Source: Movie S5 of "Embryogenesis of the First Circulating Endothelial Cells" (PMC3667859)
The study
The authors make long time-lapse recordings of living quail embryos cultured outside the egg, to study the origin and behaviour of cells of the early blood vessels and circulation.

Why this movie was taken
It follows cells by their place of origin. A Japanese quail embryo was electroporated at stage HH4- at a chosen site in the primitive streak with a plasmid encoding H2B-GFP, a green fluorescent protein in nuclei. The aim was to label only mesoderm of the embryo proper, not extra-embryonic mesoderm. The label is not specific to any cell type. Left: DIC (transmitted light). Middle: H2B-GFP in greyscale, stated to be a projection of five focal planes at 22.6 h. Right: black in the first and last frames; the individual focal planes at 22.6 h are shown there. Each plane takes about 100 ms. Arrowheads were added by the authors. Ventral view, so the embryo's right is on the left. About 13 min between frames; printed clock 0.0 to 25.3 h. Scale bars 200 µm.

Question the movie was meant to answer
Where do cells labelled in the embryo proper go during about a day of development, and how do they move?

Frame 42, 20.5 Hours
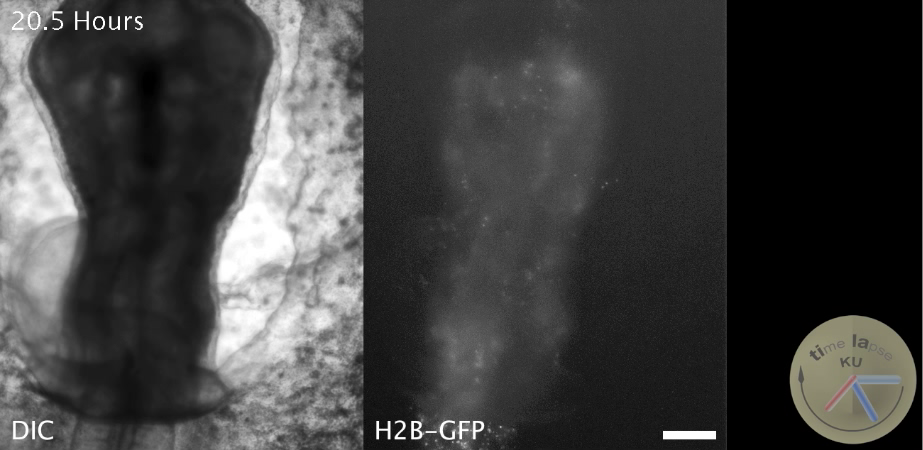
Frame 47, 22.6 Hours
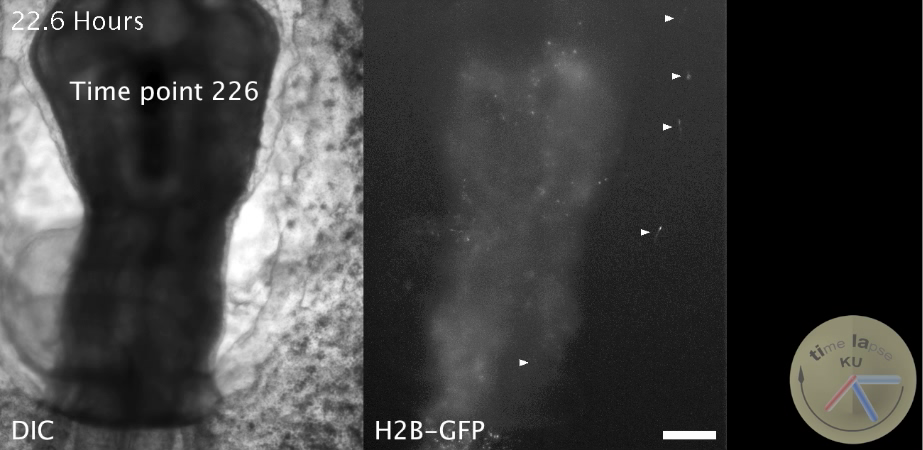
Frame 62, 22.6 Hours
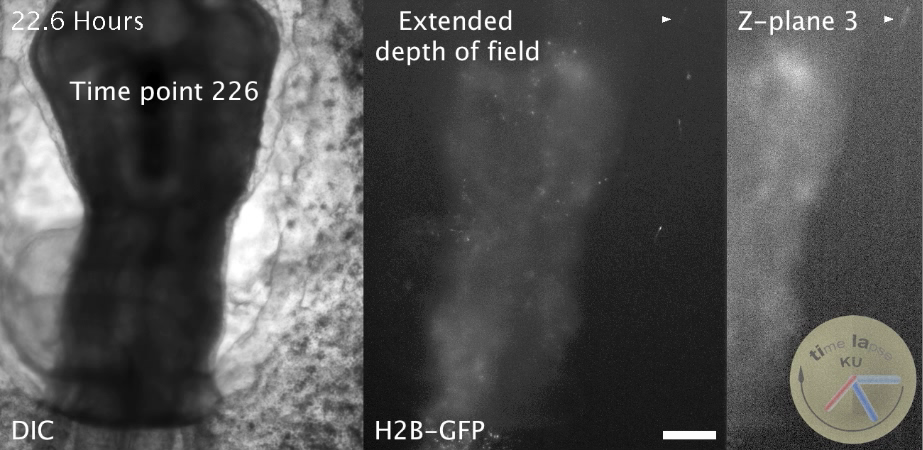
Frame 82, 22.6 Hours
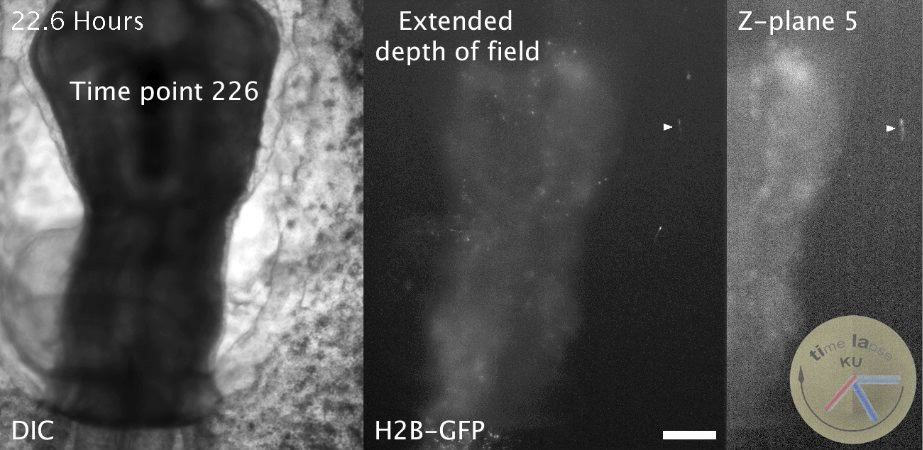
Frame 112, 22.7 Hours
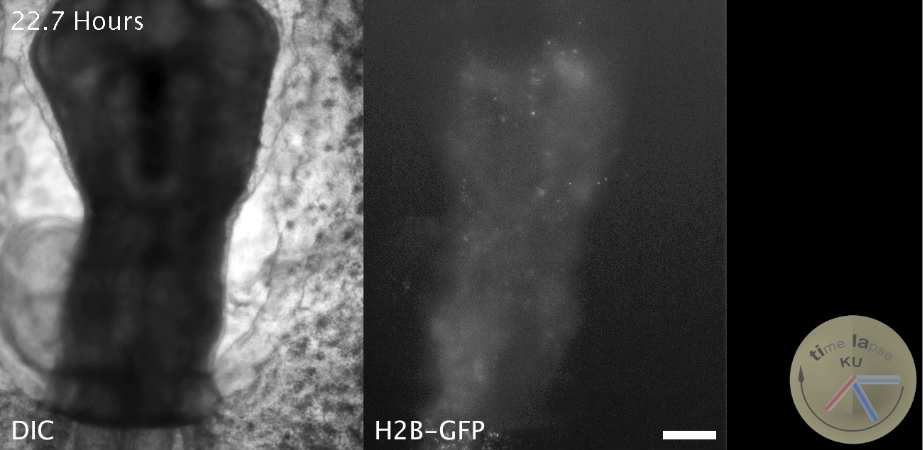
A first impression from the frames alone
One embryo-proper-derived nucleus is caught five times in successive focal planes, probably carried by blood back to the heart. Frames: at 22.6 h each of planes 3-7 holds a single marked H2B-GFP signal, stepping tailward over the yolk sac and then into the body. The outer signals are gone at 22.7 h. Inference: one blood-borne cell fits better than five fixed nuclei. It suggests that mesoderm labelled in the embryo proper can contribute a free cell to early extra-embryonic circulation. It could be an erythroid cell, a detached endothelial or endocardial cell, or a cell descended from stray extra-embryonic label. Where it entered the blood is unseen.

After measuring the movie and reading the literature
One labelled cell riding blood towards the heart
In one quail embryo whose body mesoderm was labelled, a glowing nucleus was caught in five successive focal planes, most likely as blood carried it along a vessel outside the body and into the heart inflow, which is what the authors themselves report.

Limits first. This is one event, at one time point, in one embryo. The true times of the focal planes, the cell type and the place where it entered the blood cannot be tested here.

At 22.6 h the authors hold the film and show five focal planes of the same moment. In 5 of 5 planes there is a single marked signal, stepping tailward on the embryo's left. Four lie over the yolk sac outside the body outline, and the fifth lies inside it near the heart inflow. Scored along each mark and away from the arrowheads, planes 3-7 give 4.5, 20.2, 11.5, 18.2 and 4.9 times the local noise; no site rises above zero in any other plane. Fourteen resident nuclei, by contrast, show in two to five planes. Marks 4, 5 and 6 are strong in the projection and gone in the neighbouring frames. Mark 3 is weaker. Mark 7 cannot be seen even in the projection at 22.6 h, so its disappearance was not testable.

One cell swept along by blood is the best reading. Three of five marks are long streaks close to the path, and five places in flow order would be a 1-in-120 coincidence if the planes were taken in numerical order. Two results pull the other way. Mark 7 is faint and tilted against the path. The spacing would need 2-7 mm/s at 100 ms per plane, whereas the streaks suggest about 0.8 mm/s in a 100 ms exposure. Longer intervals, pulsing flow or a second cell could each explain this. The vein's identity is my inference.

Of two other electroporated movies opened, S4 shows similar streaks in two frames; in S6 none appeared in the twelve frames viewed. Both show labelled spots far to the side of the main field, although the label is described as confined to the embryo proper. Their layer is unknown. Origin of the flowing cell in the embryo proper is therefore likely, about 75%, but untracked.

The source paper already reports all of this: the S5 legend describes a blood-borne cell passing from a head vessel into the sinus venosus during the plane series, and the Results cite it as free circulation. Figures 4, 5, 6 and S1 show the labelling and another embryo, not this event. The nearest other paper opened reached the opposite conclusion about origin, from chimeras, and the source discusses that conflict. What is left is small: the path lies outside the body outline, the stated timing does not match the spacing, and stray label deserves a check.

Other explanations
(1) Five fixed nuclei at different depths: under 1%; 14 resident nuclei persist over 2-5 planes while the five marks do not, and 3 of 5 clearly vanish. (2) More than one flowing cell, for instance a different one in plane 7: about 12%; for: weak, tilted plane 7 and the speed mismatch; against: order and one per plane. (3) Debris or an autofluorescent particle in blood: about 3%; no unlabelled control. (4) Flowing cell descended from stray label outside the embryo proper: about 20-25%. For: in 2 of 2 other electroporated movies opened, labelled spots lie far lateral to the main field (S4 from its first frame; S6 a persistent row beyond the body); the S5 labelled field is cropped at its lower left edge. Against: no nucleus was detected along the path shortly before the event, only a few at the body edge by 19-20.5 h. The layer and identity of the stray spots are unknown. (5) Erythroid, endothelial or endocardial: cannot be told; no marker in this embryo.

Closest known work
PMC3667859 (opened; the source): same event and same explanation; nothing new is left beyond the checks here. PMC3195083 (opened): quail-chick chimeras conclude circulating endothelial cells come from yolk sac and allantois, not the embryo proper; later stages, different assay, opposite conclusion; the source discusses it. PMC5400512 (abstract only): avian imaging and mouse tracing of Nkx2.5 angioblasts moving from extra-embryonic and lateral plate mesoderm into endocardium and aorta; does not concern this cell. PMC2939056 (abstract only): Tie1-YFP quail vessel imaging.

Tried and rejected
Static nuclei split by focus: rejected by plane persistence. Display splice: frames 47-111 are an intended hold. First fits for planes 6 and 7 took in arrowhead pixels; refitted and rescored. The earlier statement that all five signals are gone in neighbouring frames was too wide: it is testable for four and strong for three. An automatic streak search in S4 missed the two circled streaks and returned one other hit at frame 173, not examined; it failed its positive control and is not used. The lateral-nucleus search also picked up caption and edge peaks, ignored.

